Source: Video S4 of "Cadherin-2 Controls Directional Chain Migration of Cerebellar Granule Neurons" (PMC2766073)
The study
The authors film granule cells in the cerebellum of living, anaesthetised zebrafish embryos and test what the adhesion molecule Cadherin-2 does in their migration, comparing wild type with cadherin-2 (parachute) mutants whose early neurulation defects were rescued by mRNA injection.

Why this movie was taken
It is the wild-type reference for the rescued mutants. In the gata1:GFP transgenic line, GFP marks migrating and differentiating granule cells. One cerebellar lobe is shown, as maximum intensity projections of confocal stacks. Labels in the opening greyscale frame: midbrain (mb) left, cerebellum (cb) centre, hindbrain (hb) right, lateral up, medial down; dashed line, midbrain-hindbrain boundary (MHB); solid line, upper rhombic lip (URL), where granule cells originate. That frame is stamped 59 hpf (hours post fertilization). The second part adds coloured manual tracks of individual cells; arrows in the final image summarise each traced cell's overall displacement. Frame interval and scale are not given.

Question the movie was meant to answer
What paths do individual wild-type granule cells take through the cerebellum, and how do these paths compare between cells?

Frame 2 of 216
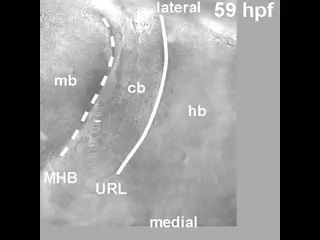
The cerebellum here is a narrow band of neural tissue caught between two borders: the midbrain-hindbrain boundary in front and the upper rhombic lip behind, where the roof of the hindbrain begins. From other work, the lip is a germinal zone whose atoh1-expressing progenitors release waves of neurons. Earlier ones mostly leave for the ventral hindbrain, while later ones become granule cells that remain in the cerebellum, settle in clusters and send out parallel fibres. To travel, each cell must extend a leading process, grip its surroundings, pull its nucleus forward and let go behind. Cadherin-2, a calcium-dependent adhesion molecule that binds its own kind on neighbouring cells and links to actin, could supply that grip, and could also let migrating cells coordinate with one another. This wild-type lobe will show what normal paths look like, so that wandering or stalled cells in the mutants can be recognised.

At 59 hpf the lobe is already shaped, with the boundary fold distinct and the lip curving from lateral to medial, so migrating cells have only a short span to cross toward the midbrain. This unlabelled view gives anatomy only: no GFP-marked granule cells are distinguishable, so it says nothing yet about their number, position or movement.

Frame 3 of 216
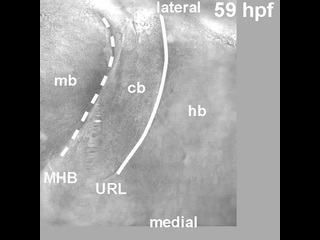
The cerebellum has not visibly changed: the lobe, the boundary fold and the lip keep the same shape and position and the clock still reads 59 hpf. This is the same anatomical view, slightly sharper through compression, so it tells us nothing yet about granule cell movement.

The sharper view does show a strip of fine cross-bands just inside the cerebellum, along the medial half of the midbrain-hindbrain boundary. This may be a blood vessel: cells flowing past while the confocal scans line by line would leave such stripes, and veins are known to run near this boundary. If so, the circulation is intact in this anaesthetised embryo, though a still image cannot prove flow. It could also matter later, because gata1 is a red blood cell gene in other work and gata1-driven GFP can label circulating cells. A brief flash in this strip should therefore not be taken for a migrating granule cell.

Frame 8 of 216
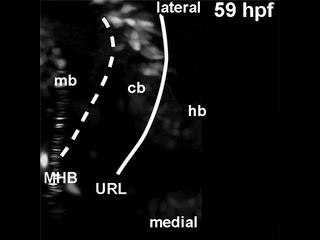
The granule cells now become visible because the view has switched from anatomy to GFP; the clock still reads 59 hpf, so no migration can be read yet. The brightest cells crowd the lateral cerebellum, between lip and boundary, while the medial part is nearly dark. Many are elongated and roughly aligned across the lobe, the shape expected of neurons migrating from the lip towards the boundary. The medial gap could mean that production, migration or reporter expression differs there.

Fainter, rounder cells in the midbrain and behind the lip show that GFP alone does not identify a granule cell. A cross-banded vessel is fluorescent, probably because labelled blood cells streak past during each line scan. It lies on the midbrain side of the drawn boundary, well away from the banded strip seen inside the cerebellum in the tissue image, so it is probably a different vessel. The strip in the cerebellum shows no matching signal here. Tissue and GFP may therefore not show the same depth, which makes cell positions relative to the lines approximate.

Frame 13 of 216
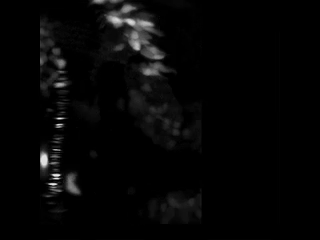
The granule cells have not moved yet: every labelled cell keeps its place, and the banding in the presumed vessel is unchanged too. Flowing blood would give a new pattern in each scan, so this is almost certainly the same 59 hpf time point with the annotations removed.

With the lines gone, several bright lateral cells are seen to be polarised, with a bulky body toward the midbrain side and a thin tail toward the lip, one of which reaches past where the lip was drawn. That would fit cells leaving the lip and drawing a trailing process behind them, but shape alone cannot tell a trailing process from a leading one.

The medial cerebellum also looks less empty than I suggested: a continuous field of faint, rounder cells runs medially from the bright group and straddles the drawn lip. They may be younger cells with little GFP, deeper cells, or another cell type; whether they brighten or elongate may help decide.

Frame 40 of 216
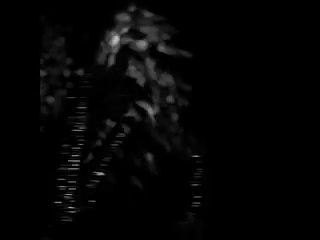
Granule cells are advancing across the lobe, forwards and, in its more medial part, laterally. The whole field slips medially for the first few scans, and the vessel by the boundary drifts steadily toward the hindbrain with the tissue, so cell movement has to be judged against it. Judged that way, from about frame 27 most bodies that can be followed gain ground toward the boundary (14 of 17), and 10 shift laterally against one medially. Movement away from the lip supports reading the lip-side tails as trailing processes. The front of the bright group also lengthens into a short arm beside the boundary; cells could be turning medially there or being added at its tip, which this view cannot separate.

Further medially, the faint round field vanishes abruptly around frame 23, too fast for cells to change one by one, so the imaged depth probably shifted. The brighter, elongated cells that then fill this part may be newly exposed, newly expressing or newly arrived. A string of small cells also appears beside a second vessel. On the lip side, one small body breaks into bright beads over several scans and disappears by about frame 37, probably a dying cell.

The bands now change from scan to scan in several vessels, as expected if labelled blood is flowing, so circulation continues.

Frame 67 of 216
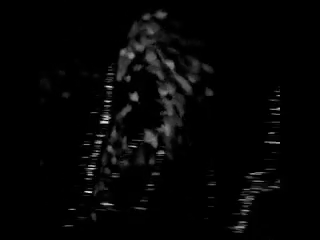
Granule cells keep moving laterally and forwards, and the labelled population closes into a loop around an unlabelled core. Judged against the drifting vessel, bodies followed in the first half of the interval shift laterally far more often than medially (14 against 2). Late arrivals show the route best. From about frame 50 to 60 a small group outside the lip-side limb runs laterally and forwards and merges with that limb, and from about frame 60 a second group starts the same way, its cells long and slanted as they close in. Following the same path in small groups would suit contact between neighbours, where Cadherin-2 could act, but nothing here tests that.

Along the boundary, the lateral arm reaches right up to the vessel as its tip slowly extends medially, while small elongated cells multiply further medially and string out beside it. Two cells just inside this row come from the medial side and move laterally, so the boundary row is not simply a medial stream. The core may hold neuropil or other neurons, such as Purkinje cells, that granule cells skirt.

Around frame 47 the midbrain cells dim as hindbrain vessels abruptly enter a wider view, so the imaged volume probably shifted; newly visible cells are not all new arrivals.

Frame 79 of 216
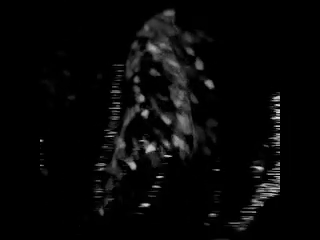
Granule cells now enter the core they had seemed to skirt. One cell from the medial group pushes a thin process laterally, and its body follows toward the boundary side. It then rounds up and stalls beside the bright cell that had lain alone near the boundary. That order, process first and body after, suggests a leading process pulling the cell forward. Another cell, next to the lip-side column, reaches a longer process laterally and toward the boundary, but its body hardly advances. This weakens my idea that the core excludes granule cells.

Along the boundary, the bright cell only drifts with the vessel, while small cells fill much of the gap on its lateral side and the medial row tightens into a continuous strand. On the lip side, the slanted cells that had been closing in from outside merge with the limb by about frame 70. Such contacts would suit Cadherin-2, though adhesion is not shown.

Fine fibres also become visible along the lip-side column; they may be trailing processes or early axons.

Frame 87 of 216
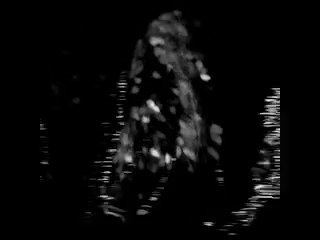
A granule cell now crosses the core in two steps: its process goes first and its body waits. This is the cell by the lip-side column whose body had hardly advanced. The body holds still while the process thins and reaches cells near the boundary. It then jumps along that path within a few frames and slows beside another bright cell, leaving a faint trailing thread. In mouse granule neurons, such jumps come from actomyosin and microtubules pulling the nucleus into a leading process already anchored ahead; probably the same happens here, and Cadherin-2 could help anchor it, though no adhesion is shown.

The bright cell it meets, which I had described as only drifting, has itself left the row of small cells along the boundary and moved inward and medially, with a thin thread briefly linking it back. Granule cells therefore enter the core from both sides. Their pairing could be specific adhesion or chance overlap in projection.

Much of the medial strand fades, perhaps partly from a depth change, so cell loss cannot be inferred.

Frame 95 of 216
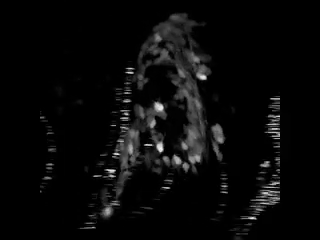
Granule cells are now leaving the core or settling within it. The crossing cell draws in its pointed trailing thread and rounds up against the bright cell. Their cluster then keeps its place relative to the vessel, so this contact outlasts a chance crossing. Cadherin-2 could stabilise it, although overlap in depth is still possible.

Further laterally, a lone round cell waits, then elongates toward the boundary, crosses the gap quickly and stops against the row of cells there. This is another pause-and-jump, now ending at the boundary row. A third core cell lengthens and slides medially beside the lip-side column until it can no longer be told apart from it. Neighbouring cells thus take different routes.

At the medial end, small cells space out into a row bridging the two limbs, and one bright cell points a process laterally into the core. The medial strand beside the boundary reappears, so its earlier fading was probably not cell loss. The round bright body newly seen at its tip, beside the vessel, cannot be identified.

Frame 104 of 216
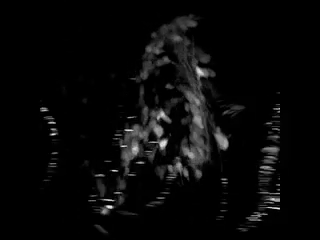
Granule cells now show that putting out a process does not commit them to move. The bright cell at the medial edge of the core extends its process laterally, forks it, with one branch toward the lip-side column, then withdraws it to a stub while its body barely shifts. Leading tips in other migrating neurons branch in this way when sampling their surroundings; probably this one found too little grip to pull against, or a cue to stay. The paired cells beside the boundary row move slowly medially, still together, which narrows the gap to it and further supports a lasting contact.

Along the lip-side column, cell bodies thin out laterally and uncover parallel fibres, while bodies stay packed medially. That fits medial movement that leaves trailing processes or early axons behind, though depth change could contribute. A few cells remain isolated in the lateral core.

The bright body beside the vessel comes and goes between scans, so it is probably a blood cell rather than a granule cell.

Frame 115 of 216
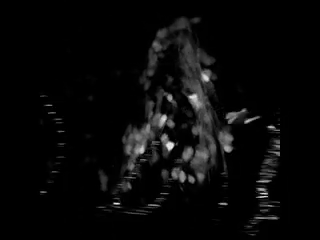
A granule cell now leaves the lip-side column and crosses the core towards the boundary. It first sends short processes into the core while its body stays by the column, then lengthens, detaches and advances laterally and forward, ending near the boundary row with a small fragment or process behind. Within the column, a bright body also appears to shift laterally along the fibres, although overlapping cells could mimic this. The fibres therefore may offer a track for cells as well as being their processes.

The cell at the medial core edge tries again and fails: it extends a long lateral process, replaces it with a short branched one towards the column, then loses nearly all of it without moving. Meanwhile a neighbour from the boundary side settles against it, perhaps holding it through adhesion.

Medially, the bridging cells become round and distinct, as expected of settling cells. Outside the column, on the lip side, one large body resolves into several; division or separating overlap are both possible.

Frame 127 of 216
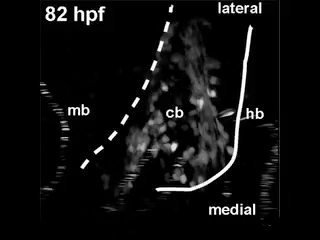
The granule cells are settling: bodies in the medial lobe shift less from scan to scan than they did early on, and the core-edge cell that tried twice to leave keeps its place and sends out no new long process. The clock reads 82 hpf, so everything since 59 hpf took about 23 hours. If the scans were evenly spaced, about 12 minutes apart, the earlier jump across the core took little more than half an hour, and the pauses around it an hour or longer.

Movement continues on the lip side. A compact clump beside the column loosens into a chain of cells along the outer fibres, while its brightest cell stays at the medial end. The redrawn lip puts these cells inside the cerebellum; they may be later cells joining the column. Chain-like contact would suit Cadherin-2, but alignment to fibres alone could produce it.

The boundary row and medial strand also lie on the cerebellar side of the redrawn boundary. The lobe's cells thus appear to respect that border, turning or stopping rather than entering the midbrain. Laterally, bodies keep thinning as fibres show through, but few bodies can be seen to travel, so fewer cells arriving, fading GFP or a changed depth could explain it as well as cells moving away.

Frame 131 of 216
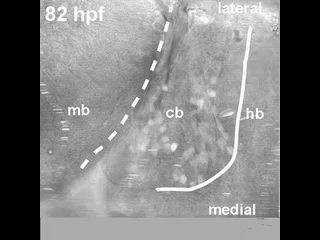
The granule cells have not moved: every body, and even the banding in the vessels, keeps its place, so this is the same 82 hpf time point with the GFP now blended over the tissue image. The weaker fibres only seem lost because the background covers them.

The overlay does show what the cells are surrounded by. The core between the two limbs has the same granular texture as the rest of the lobe, so it is probably solid tissue containing unlabelled cells or neuropil rather than a fluid space. That fits cells crossing it by reaching a process ahead to grip something. Laterally, a dark cleft, probably the boundary fold, runs just on the cerebellar side of the dashed line, and one bright cell of the boundary row lies at its medial end. The tissue edge itself may therefore help to stop or turn cells, alongside any molecular cue. The lip shows no comparable edge, so cell positions relative to it remain approximate.

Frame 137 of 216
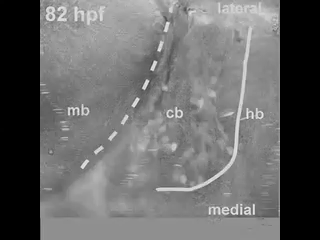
The granule cells have not moved. Every body keeps its place and the vessel banding is unchanged, so this is still the 82 hpf time point. The labels dim together with the tissue, so the weaker signal is an editing fade and does not mean that cells lose GFP, die or sink out of view.

The endpoint therefore stands: bodies gathered toward the medial lobe, a few left laterally and on the fibres, and none clearly across the midbrain boundary. Beyond the medial strand, a pale, smooth wedge between midbrain and cerebellum holds no distinct labelled cells. It may be a ventricular space or a gap at the midline, which would offer migrating cells nothing to grip, but this view cannot identify it.

A final arrangement cannot show which route each cell took to reach it. Many bodies moved laterally and forwards earlier, yet they now lie mostly medially, so later arrivals may make up much of the endpoint. Only following individual cells can tell whether the lateral, forward runs are a path most cells share or the sum of different ones.

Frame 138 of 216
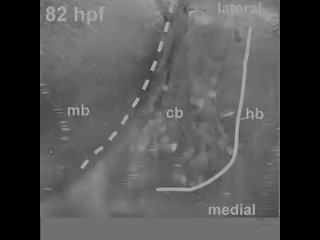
The granule cells have not moved. Their bodies and even the blood-cell streaks in the vessels keep their places while the tissue, lines and lettering all darken together, so this is still the 82 hpf time point fading out. The dimming says nothing about GFP levels or cell survival, and the endpoint stands: labelled cells are gathered mainly in the medial lobe on the cerebellar side of the midbrain boundary, with a few left laterally. How each cell reached its place, and whether neighbours shared a route, still has to come from following them individually.

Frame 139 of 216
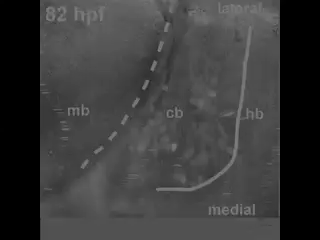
The granule cells have not moved. Their bodies, the fixed blood-cell streaks and the midbrain boundary all keep their places as the whole image darkens further, so this is the same 82 hpf time point, still fading out. The faintest cells sink into the background first, along the medial strand and the lip-side fibres, while the brightest bodies near the medial core stay distinct. That order follows from their starting brightness and does not mean that those cells switch off GFP or die.

The earlier reading stands: after about 23 hours the labelled cells lie mostly in the medial lobe, with none clearly across into the midbrain. Whether they reached it by a shared path remains open until single cells are followed.

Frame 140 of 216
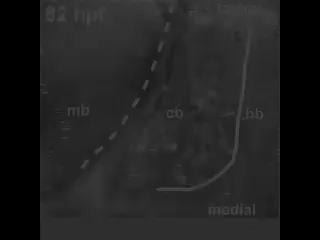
The granule cells have not moved. The last bodies that can still be made out, near the medial core and along the lip-side column, keep their places, as do the blood-cell streaks in the vessels. This is therefore still the 82 hpf time point, now almost faded out, and the loss of the fainter cells says nothing about their GFP or survival.

No biological time passes here, so the endpoint is unchanged: labelled cells lie mainly in the medial lobe, on the cerebellar side of the midbrain boundary. The open question also remains, because cells that bent along the boundary, followed the lip-side column or crossed the core could all have ended in this same arrangement.

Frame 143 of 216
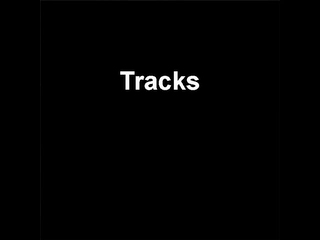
No granule cells are in view: the 82 hpf image has faded out and a title card introduces the tracks of individual cells, so nothing new has happened in the cerebellum.

The tracks can separate explanations that the endpoint could not. If granule cells share guidance cues or coordinate through contacts, neighbouring paths should run parallel and turn at similar places near the midbrain boundary. If each cell mostly follows its own cues, paths should cross or diverge, as the core-crossing cells already hinted. Uneven spacing along a path would support the pause-and-jump movement.

Two cautions apply. The tissue itself drifted earlier, carrying the vessel toward the hindbrain, so a track may combine migration with drift. Cells followed by hand are also probably the bright, well-separated ones, which may under-represent those packed in the lip-side column, where contact between neighbours should matter most. Even parallel paths would not by themselves show that Cadherin-2 is responsible; that needs the mutant.

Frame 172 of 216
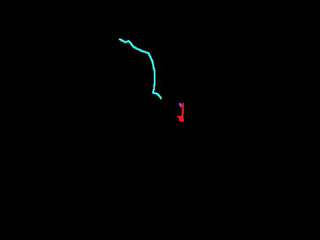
The tracked granule cells all make headway laterally, and three clearly also advance towards the midbrain boundary. This is the same lateral, forward movement seen in the GFP images, now cell by cell. The medial build-up at 82 hpf is therefore not explained by these cells and may reflect late arrivals, new GFP expression or depth change.

The cells share a direction but not a single route. One runs obliquely towards the boundary. A second shifts forward, runs laterally past the start of the first path, then bends forward beyond it. A third advances similarly, doubles back and turns again, while a cell nearer the lip jitters in place before moving laterally. A fifth track has barely begun. A common cue could bias direction while local grip and contacts, perhaps through Cadherin-2, set pauses and reversals. Drift towards the hindbrain would not produce these forward runs.

Two tracks are removed as others lengthen; this need not mean cell death.

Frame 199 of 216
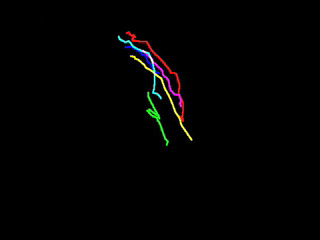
The granule cells prove to share a route: set side by side, nearly all six paths run laterally from the lip side, then bend towards the midbrain boundary and draw together at their forward ends.

The cell that jittered near the lip breaks into a long run beside a neighbour, the two keeping close and advancing at similar rates. It slows after turning forward and jitters again, as if settling. A later starter from further medially runs almost straight, turns and slows too. These paths probably belong to cells like those that ran in from outside the lip-side limb in the middle part of the GFP sequence, whose direction and order they resemble. Cells passing the bend at different times partly retrace the same ground, suggesting a lasting cue or substrate. The side-by-side run probably also reflects contact between neighbours, where Cadherin-2 could act, but neither is tested.

Individual variation remains: one cell loops back and ends more medially, and another's path is short.

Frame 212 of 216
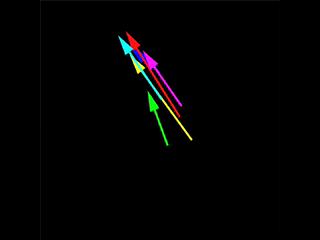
The granule cells prove to share one net direction: once each path is reduced to its overall displacement, all six point laterally and forward, away from the lip and towards the midbrain boundary. Four arrows are almost parallel, within about 5 degrees of one another and roughly a third of the way from straight lateral to straight forward. The fifth, from the cell that looped back, points more directly laterally, and the sixth, short and largely hidden beneath the others, tilts more towards the boundary. The loop and pauses therefore delayed cells without reversing their course.

Such agreement among cells starting from different places probably reflects a common cue that keeps them polarised, possibly with contacts aligning neighbours. If Cadherin-2 supports this coherence, mutant arrows should scatter; if it mainly provides traction, they should shorten.

The arrows hide the shared bend, and their lengths cannot be read as speeds because tracks began and ended at different times. Six hand-picked cells may also not represent the whole lobe.

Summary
Granule cells arise at the upper rhombic lip and cross a narrow cerebellum to settle and differentiate. From other work, each cell extends a process, grips its surroundings and pulls its nucleus forward; Cadherin-2 could supply grip or contact between neighbours. At 59 hpf GFP-labelled cells crowd the lateral lobe, many elongated between lip and midbrain boundary. The next 23 hours span about 113 scans, roughly 12 minutes apart if evenly spaced. The tissue drifts steadily toward the hindbrain, but judged against a vessel near the boundary most followed cells move forwards and laterally in the first third to half (frames 27–54), and small groups run in from outside the lip-side limb and merge with it (frames 50–70). The population forms two limbs around a sparsely labelled core. Cells then enter the core from both limbs, process first and body after in pauses and jumps, and some stay against neighbours. By frame 115 parallel fibres show laterally, while rounder bodies gather medially. At 82 hpf none has clearly crossed into the midbrain. The medial build-up need not mean that cells migrated medially; late arrivals, new GFP expression or changed imaging depth could contribute.

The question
The six tracked cells take similar paths: most run laterally from the lip side, then bend towards the midbrain boundary and converge (frames 157–199). Their net displacements agree closely: four arrows lie within about 5 degrees, one points more directly laterally and one is short, partly hidden and tilted more forward (frame 212). Individual cells still pause, jitter or loop back, so wild-type migration is coherent in direction but variable step by step. Unselected bodies in the GFP sequence move the same way in the first half, which supports the tracks; later movements are smaller and more mixed. The movie answers the question clearly for these cells and only partly for the lobe, because they were hand-picked, tissue drift was not visibly corrected and speeds cannot be read. It does not itself test Cadherin-2's role; in the companion movie of rescued mutants (Video S5) the arrows scatter in many directions.

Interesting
First, a cell at the core's medial edge twice extends a process, branches it and withdraws it without moving (frames 95–115, about four hours if scans are even). It may be sampling for grip or a stop cue. The behaviour is clear, the meaning a guess. Imaging actin and Cadherin-2 in single cells, with local Cadherin-2 loss, could test this.

Second, fibres become visible laterally as bodies build up medially (frames 79–127), although tracked cells move laterally. A companion wild-type movie (Video S2) ends with the same layout in both lobes, with the lip-side fibres running on across the midline, so they are probably parallel fibres and not only trailing processes. Later cells might settle medially while axons extend laterally, or earlier cells might move back. I am fairly sure of the pattern, unsure of the cause. Photoconverting lateral and medial cells separately, with an axon marker, would tell.

Third, labelled cells stop or turn near the midbrain boundary, where a dark cleft, probably the fold, lies laterally (frames 131–139). The tissue edge or a molecular cue could hold them. I am moderately sure they respect the border. Transplanting granule progenitors across it, or disrupting the fold without changing boundary identity, could separate these.

